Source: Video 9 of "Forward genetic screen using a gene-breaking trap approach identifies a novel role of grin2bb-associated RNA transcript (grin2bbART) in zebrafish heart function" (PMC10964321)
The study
The authors screen zebrafish lines carrying gene-breaking transposon insertions and study one line, bh, whose insertion maps to intron 2 of grin2bb, a gene for an NMDA receptor subunit. They compare hearts of homozygous bh-/- fish with those of wild-type siblings.

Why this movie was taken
It belongs to the calcium imaging of 2 dpf embryos, anaesthetised and injected with Calcium Green-1 dextran, a dye whose fluorescence reports calcium. Hearts were imaged by confocal microscopy (20x objective, 488 nm excitation, 510 nm emission). The file looks like a recording of a computer screen: left, a white trace in a plot, apparently fluorescence intensity over time; right, the greyscale fluorescence image with a red outline, apparently the measured region. Genotype is not labelled; bh-/- is most likely but not certain. The methods give both 30 Hz capture and 12 frames per second; playback speed and scale are unknown.

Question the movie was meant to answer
How does the calcium signal in the embryonic heart behave over time, and how does it relate to the heartbeat?

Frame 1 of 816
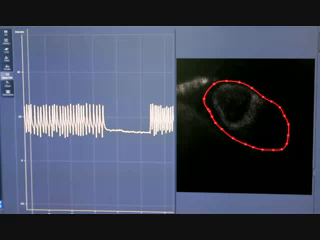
The 2 dpf zebrafish heart is a looped tube with an atrium and a ventricle, each with a thin muscular wall around a blood-filled lumen. In other work, pacemaker cells at the venous inflow start each beat. The action potential spreads from atrium to ventricle, and calcium entering through L-type channels, with some release from internal stores, triggers contraction; removing the calcium lets the muscle relax. Calcium Green-1 reports this cycle, and the experiment asks whether it stays regular when the NMDA receptor gene grin2bb may be disrupted.

Here one chamber is caught in optical section, its dim, dye-filled wall curving around a dark lumen. Its identity, and its phase in the beat, cannot be settled from one frame. The rest of the outlined region is dark, so the other chamber may lie there out of focus or in a low-calcium phase.

The trace already shows the whole episode: a rhythmic train of transients, an abrupt silence lasting many beat intervals, then sudden resumption. Signal during the silence stays low, near the troughs, which suggests cells resting without a trigger rather than held in calcium overload. Wall movement through the region and focal plane also changes intensity, so the spikes may mix calcium with motion.

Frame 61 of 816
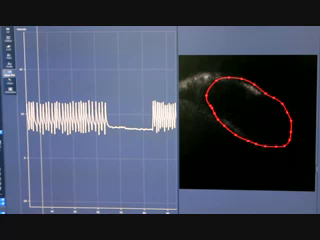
The heart is beating within the first rhythmic train, and its muscle switches between two states. In one, the wall closes into a compact ring around a lumen; in the other, the ring is gone and only two short stretches of wall remain, on opposite flanks against the outline. The ring appears, disappears, returns and disappears again, so this is a repeating cycle. The playback cursor has advanced only a few transients, so the silence still lies ahead.

The ring is probably the contracted chamber, with its wall drawn inward and thickened, and the separated flanks the same chamber refilled. That would make the outline an envelope around the full stroke, so the dark area I suggested might hold the other chamber may simply be room for this one to expand. Two chambers alternating through the focal plane would look similar, however.

Because the wall almost leaves view each cycle, motion must contribute to the trace. Spike height therefore cannot be read as calcium alone, although spike timing still follows the beat.

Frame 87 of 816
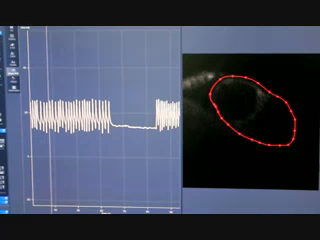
The chamber muscle completes two beats, each followed by relaxation. From separated flanks, the wall draws into a thick, bright ring around a small lumen, which is probably contraction near the calcium peak. It then becomes dim and thin around a wider lumen, brightens and narrows once more, less strongly, and dims again. Between contractions calcium is probably pumped back into stores and exchanged out of the cells, lowering Calcium Green-1 fluorescence as the myofilaments release and blood refills the lumen.

This adds a third state to the two I described: a dim, wider ring, which follows both contractions and so belongs to the recovery part of the beat. Because this wall stays in view while dim, and neighbouring tissue stays bright, loss from the focal plane cannot explain all of the signal change. Falling calcium fits, although stretching and some motion out of focus could also dim the wall.

The chamber spends more of each cycle dim than bright, as expected if calcium enters quickly and is cleared more slowly. The cursor is still in the first train, so this is not the long silence.

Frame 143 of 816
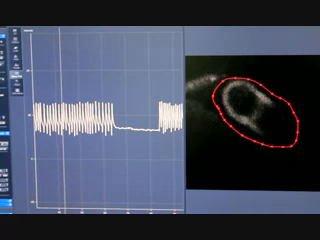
The heart keeps cycling and fires four beats, still short of the silence. After each of the first three the chamber wall returns to a dim ring around a wide lumen, and it is finally caught again as a thick, bright ring around a smaller one, probably near peak contraction. The dim ring is therefore a recurring phase of every beat, between relaxation and the next activation.

In at least two of these beats both flanks of the wall brighten while the lumen is still wide, and only then does the wall draw in as a closed ring. Calcium rising before the muscle has fully shortened would look like this, as expected if calcium triggers contraction, although wall moving into the focal plane could mimic the early rise.

In another view the wall nearly vanishes, leaving two faint flanks. The trace's deepest troughs likewise dip slightly below its level during the silence. Cells probably do not fall below resting calcium at each beat, so wall movement likely deepens those troughs.

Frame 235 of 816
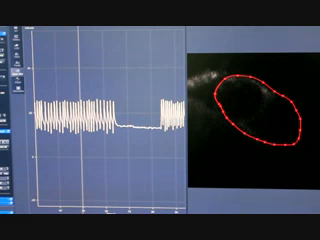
The heart fires about six more beats with the silence still ahead, and its rhythm is sustained but uneven. The chamber repeats the same cycle, a bright contracted ring, a dim ring around a wide lumen and an opening to two flanks, so each trigger still produces a complete response. The spacing of the matching transients varies about 1.6-fold, from roughly 0.9 to 1.4 s if the axis ticks mark 10 s. The pacemaker, or conduction from it, is therefore not keeping a steady pace, even well before the silence.

When the chamber opens, it leaves two flanks and a long, dark lumen, and traces of both ring and flanks can be very faint just before the next activation. Probably this is the expanded, filling state. The neighbouring tissue stays bright, so the loss of signal belongs to the chamber. In that open state little wall lies within the focal plane, which supports my view that movement, more than very low calcium, makes the deepest troughs.

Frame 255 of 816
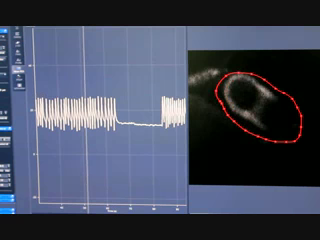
The heart completes roughly one beat and starts another, still within the first rhythmic train, and the order of events becomes clearer. The nearly invisible chamber first brightens along its two flanks while the lumen is wide. A faint ring then joins the flanks, fades to a dim, broad ring and almost disappears. In the next rise, weak flank signal precedes a bright, thick ring drawn inward around a smaller lumen. Signal rising before full narrowing fits calcium triggering contraction, and the dim ring probably belongs to relaxation, as calcium is cleared and the lumen refills.

The bright ring and flanks now appear together, so I should correct my earlier use of separated flanks as simply the refilled state: they can also mark the onset of activation. Recording a screen may blend successive moments, however, and wall entering the focal plane could mimic calcium rise, so the delay between calcium and shortening cannot be measured here.

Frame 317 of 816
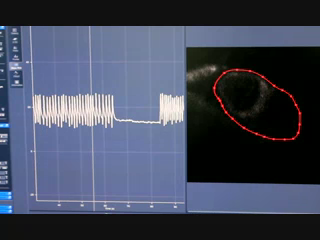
The heart keeps beating as before, firing about four more times with the silence still ahead. The bright, narrowed ring with its flanks returns with much the same shape, so each trigger probably recruits the muscle to a similar extent, with no sign yet of weakening before the pause. Between these states the wall goes dim around a wider lumen.

The signal swing is uneven: the rounded end and flanks brighten strongly, while the arc closing the lumen toward the empty part of the region is faint in both phases and is the clearest remnant at rest. So the dim ring is not simply the whole bright wall fading evenly, as I implied. That arc may be differently active tissue, or wall crossing the focal plane.

If the blurred axis ticks mark 10 s, beats in the first train come about 1.2 s apart on average, near 50 per minute. That is slow for this age: in another study embryos of 2 to 3 dpf beat about 130 times per minute with or without tricaine (PMC13498993). Ordinary anaesthesia is thus a weak explanation, though the dose here is unknown; genotype, temperature or a different axis scale could contribute.

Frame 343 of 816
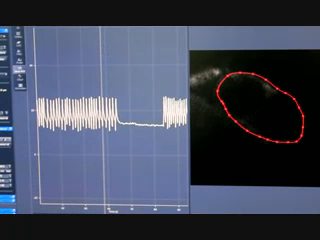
The chamber completes one full beat and opens for the next, and the sequence now reads as a three-step cycle. The wall rests as a dim ring, opens until only its flanks show, then closes into a thick, bright ring before returning to the dim ring. By the end it has opened again and nearly vanished.

A resting wall that widens just before contracting would fit a ventricle stretched by atrial emptying, then activated; in zebrafish larvae atrial contraction is the main source of ventricular filling (PMC8771564). This is still a guess here, since no second chamber is identified. It would refine my earlier view that the dim ring marks active refilling: it may be the pause after relaxation, with most filling coming afterward. It would also put the trace's deepest troughs at maximal stretch, and predicts a dim ring during the silence.

The last few spikes before the silence keep their height and are spaced more widely than the quick run before them, about 1.4 s against just under 1 s if the ticks mark 10 s. The pacemaker may be slowing, but equally long intervals occur near the start of the train, so this could be its ordinary unevenness.

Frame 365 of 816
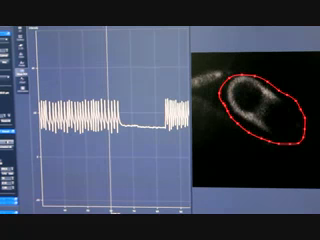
The heart completes one more beat and fires the next, so the three-step cycle can now be followed in order. The nearly vanished chamber snaps into a thick, bright ring, dims, lingers as a faint, wider ring, opens to two weak flanks, then closes brightly again. Activation takes little time and recovery more, as expected when a calcium influx is fast and its clearance by pumps and exchangers is slower.

Early in recovery the ring fades while keeping almost the same shape, and only then widens. Falling Calcium Green-1 signal before relaxation is better evidence for calcium clearance than for motion, although blended screen images could contribute.

The arc closing the lumen outlasts the rest of the dim wall, then vanishes as the chamber opens. It might be the junction with a neighbouring chamber, widening for late filling.

The second contraction matches the first, and about three transients remain before the silence, so the muscle still responds fully to each trigger.

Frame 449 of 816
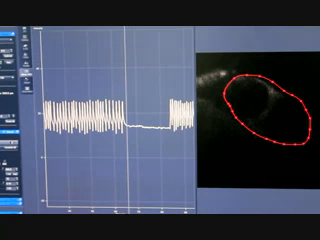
The heart fires its last beats of the first train and enters the long silence. The chamber relaxes from a bright contracted ring, passes through dim, wide states, shows a moderately bright ring once more, then fades to a thin, faint wall around a wide lumen as the cursor moves just past the final spike. That spike is full height, so the muscle probably stops for lack of a trigger, not because its response weakened.

After it, the trace settles as a smooth, slowing decline without the usual deep dip. Calcium Green-1 probably reports residual calcium being cleared, while the missing dip suggests the pre-contraction opening did not happen. The faint arc closing the lumen also persists, partly matching my predicted resting ring, though the wall is dimmer than expected.

If this is the ventricle, an atrium still beating should keep stretching it and ripple the trace. The flat silence ahead therefore favours pacemaker arrest or block upstream over atrioventricular block, but no atrium is identified.

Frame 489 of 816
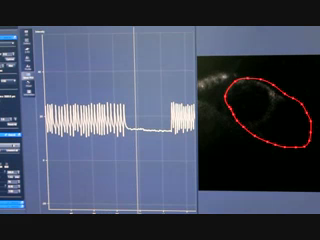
The heart is at rest: its muscle fires no beat while the cursor crosses roughly two to three beat intervals, about the first quarter of the silence. The chamber wall stays a thin, dim ring around a wide, rounded lumen, with no bright contraction and no opening into separate flanks. This supports my prediction that the dim ring is the relaxed state, and that the deepest troughs come from wall movement in the working cycle.

The Calcium Green-1 trace has nearly levelled off, so most calcium left from the last beat has probably been cleared. Low signal with a wide lumen argues against arrest in sustained contraction from calcium overload. The steady lumen also shows no sign of rhythmic filling from an upstream chamber, which favours a failed pacemaker or a block near the inflow. Anaesthesia, genotype or both could cause that, and these views cannot separate them. Neighbouring tissue keeps its brightness and position relative to the heart, so loss of focus is unlikely to explain the quiet.

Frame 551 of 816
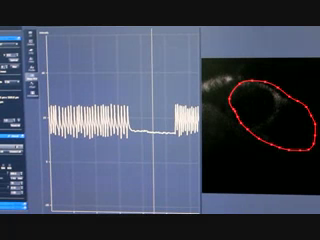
The heart stays arrested. The cursor crosses another four or so beat intervals, to about the middle of the silence, while the chamber wall remains a thin, dim ring around the same wide lumen. Mature working heart muscle can show escape beats when its normal drive fails, but none appears here. That is less telling than it would be in an adult: in other work the zebrafish ventricle could pace itself by 4 dpf but not earlier (PMC4161048). If this is the ventricle, its silence is what losing the drive should look like at 2 dpf, whether the pacemaker stops or its impulse is blocked on the way.

The Calcium Green-1 trace shows no spontaneous transients, which argues against stores overloaded enough to release calcium unprompted. It still falls a little, so my earlier "nearly levelled off" needs softening. Part of that fall is a small step rather than a smooth drift, which favours a slight shift of the wall; slow calcium extrusion and dye bleaching would be more gradual, and could add to it.

The lumen does not visibly swell, so blood is probably not accumulating. In other work zebrafish larvae can survive without circulation up to 5 dpf (PMC8771564), so such a pause need not injure the muscle.

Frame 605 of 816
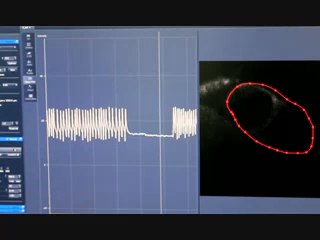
The heart chamber remains arrested: over roughly another three to four beat intervals, to nearly three quarters of the way through the silence, no muscle in view starts a beat. The chamber wall keeps its thin, dim ring around the same wide lumen, and the Calcium Green-1 trace is nearly flat, so the muscle stays relaxed at low calcium. If the axis ticks mark 10 s, the whole pause lasts about 20 s, or some 17 average beat intervals, far longer than one dropped beat.

The rest of the trace shows no gradual calcium rise or small failed transients before the beat resumes; the first spike is already about full height. Cells that keep their stores and excitability through the pause would respond this way once a trigger returns, which again favours a missing trigger over failing muscle. Spikes after the pause are also more closely spaced than those just before it, so the pacemaker probably restarts faster than it stopped.

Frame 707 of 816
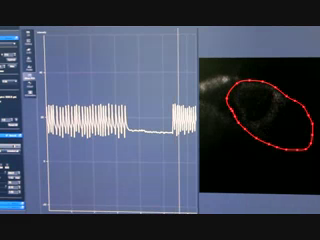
The heart restarts after its pause and beats at once with a full response. The chamber rests as a faint ring for most of this interval, with no flicker of local activity. Then the closing arc fades while the lumen is wide, both flanks light up with Calcium Green-1, and the wall draws into a thick, bright ring; two further beats follow quickly. The opening to flanks that was missing during the arrest thus returns with the very first beat. If atrial emptying causes that opening, the upstream chamber resumed together with this one, as expected if the trigger returned from the inflow along an intact route into muscle that had kept its excitability and calcium supply. The abrupt restart fits a pacemaker resuming or an inflow block lifting; these views cannot separate the two.

By the end, after the third beat of the second train, the wall is dim again, yet it sits further inward and looks thicker than during the pause. Calcium has probably fallen before the muscle has fully lengthened. This corrects my treatment of the dim ring as one relaxed state: during beating it probably spans a chamber still relaxing to one refilling, whereas the wider ring of the arrest shows true rest.

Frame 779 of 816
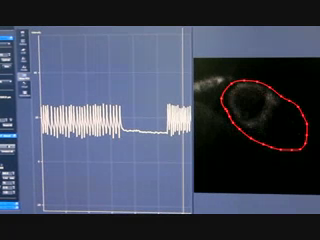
The restarted heart has settled into a sustained rhythm, its muscle cycling through about seven more beats. In several of them the flanks light up around a wide lumen, the wall then closes into a bright, narrowed ring, and the ring dims, so the full working cycle has returned in the same order as before the arrest. The final dim ring sits further inward than the wall did during the arrest, supporting my reading that it marks incomplete relaxation or filling.

Calcium Green-1 spikes in the second train are closely spaced, about 0.9 s apart if the ticks mark 10 s, against about 1.2 s in the first train, and nearly as tall as before the pause. The first few are at most slightly taller, so the long rest neither emptied the calcium supply nor clearly potentiated the beat. This would fit muscle relying largely on calcium entry at each action potential: blocking L-type channels suppressed both voltage and calcium signals at 54 hpf (PMC4161048). The troughs are somewhat shallower than in the first train, probably because shorter intervals allow less stretch or less calcium clearance.

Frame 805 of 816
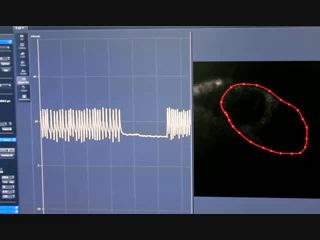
The heart keeps its restored rhythm for two more beats as the cursor reaches the end of the trace. In both, Calcium Green-1 lights the flanks while the lumen is wide, and a bright, narrowed ring of nearly the same shape follows, so the muscle still responds evenly to each trigger. Signal again rises before the wall has closed in, which fits calcium preceding shortening, although wall entering the focal plane could contribute.

The dim wall varies: one ring reaches almost to the outline, and the last view keeps little more than the closing arc. During beating it probably spans early relaxation to nearly full filling, so a single dim view does not fix the phase.

Across the whole trace, calcium transients and contraction stop and return together, favouring intermittent loss of the trigger over failed excitation-contraction coupling. Whether the pause would recur, or stems from grin2bb disruption, cannot be judged from this one heart.

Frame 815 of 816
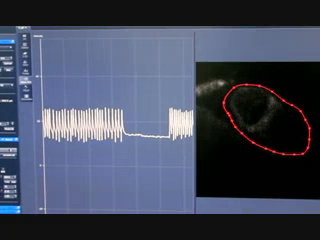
The heart runs through most of one last beat, which repeats the order seen in the beats before it. The chamber opens until its closing arc disappears and only two faint flanks remain, as expected if late filling stretches it. Those flanks then brighten abruptly with Calcium Green-1 almost where they lay, while the lumen is still wide, and only afterward is the wall seen drawn inward as a ring. Calcium rising before shortening fits calcium triggering contraction, although wall moving into the focal plane or blended screen images could still contribute.

The ring next fades while staying off the outline, so calcium is probably cleared before the muscle has fully lengthened. The arc returns with the narrowed wall, so its disappearance belongs to the opening phase, perhaps as an inlet widens.

The cursor is still at the end of the trace while the flanks brighten and the wall begins to close, so this onset belongs to the second train and coupling appears intact after the pause. The cursor is gone from the trace for the fading ring; playback may by then have returned to the start, so only the onset should be counted.

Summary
The heart beats when a pacemaker impulse raises calcium in its muscle cells. The muscle then shortens, and it relaxes once calcium is cleared. From frame 1 to about frame 425, one chamber, probably the ventricle, cycles through about 26 beats, moving between a dim wide ring, open flanks and a bright contracted ring (frame 365). If the blurred ticks mark 10 s, beats come about 1.2 s apart, unevenly, from roughly 0.7 to 1.6 s. The muscle then rests as a thin, dim ring around a wide lumen until about frame 677, roughly 20 s of trace time or 17 average beat intervals, without any escape beat (frame 605). It restarts at once with nearly full-height Calcium Green-1 spikes, faster than before at about 0.9 s, and fires about 13 beats by the end.

One caution: the cursor leaves the end of the trace between frames 811 and 813. The onset of the last beat belongs to the second train, but playback may have looped before its final fade (frame 815).

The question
The movie answers the question partly. Calcium rises once per beat in two trains, the first uneven, separated by one long silence, and contraction stops and returns with it (frames 365, 449, 605, 707). Within single beats, before and after the pause, the flanks brighten before the wall is seen to narrow, and the signal fades before it widens (frames 255, 365, 681, 805). This fits calcium driving each contraction, with the pause caused by a lost trigger. Companion Video 8 appears to be the same recording, since its beat intervals match this trace; it adds about 25 earlier beats without another pause, and is not an independent repeat. Three limits remain: wall movement also changes the measured signal, blended screen images blur the delay, and neither genotype nor a control is shown. The movie therefore cannot link the pause to grin2bb.

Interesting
First, the heart stops abruptly after an uneven, slow rhythm and restarts at full strength. This could mean intermittent pacemaker failure or inflow block, perhaps from altered pacemaker currents, excess vagal input or anaesthesia. The missing escape beats do not separate these, because in other work the ventricle could not pace itself before about 4 dpf (PMC4161048). Anaesthesia at a usual dose seems a weaker candidate for the slow rate, since tricaine barely changed it at 2 to 3 dpf (PMC13498993), but the dose here is unknown. I am confident of the pause but not of its cause. Voltage imaging of inflow, atrium and ventricle in genotyped siblings, across anaesthetic doses and with atropine, would help.

Second, the deepest troughs and the opening into flanks vanish during arrest, and the opening returns with the first beat. Atrial filling may stretch the ventricle before each beat, so the troughs would report movement more than calcium. I am moderately sure. Imaging both chambers with a ratiometric calcium sensor, then repeating with contraction blocked, would test this.

Third, the arc closing the lumen stays weak while the rest of the wall lights strongly. It may be junctional tissue with smaller calcium transients, or wall crossing the focal plane. I am unsure. Fast volumetric calcium imaging with a junction marker would decide.

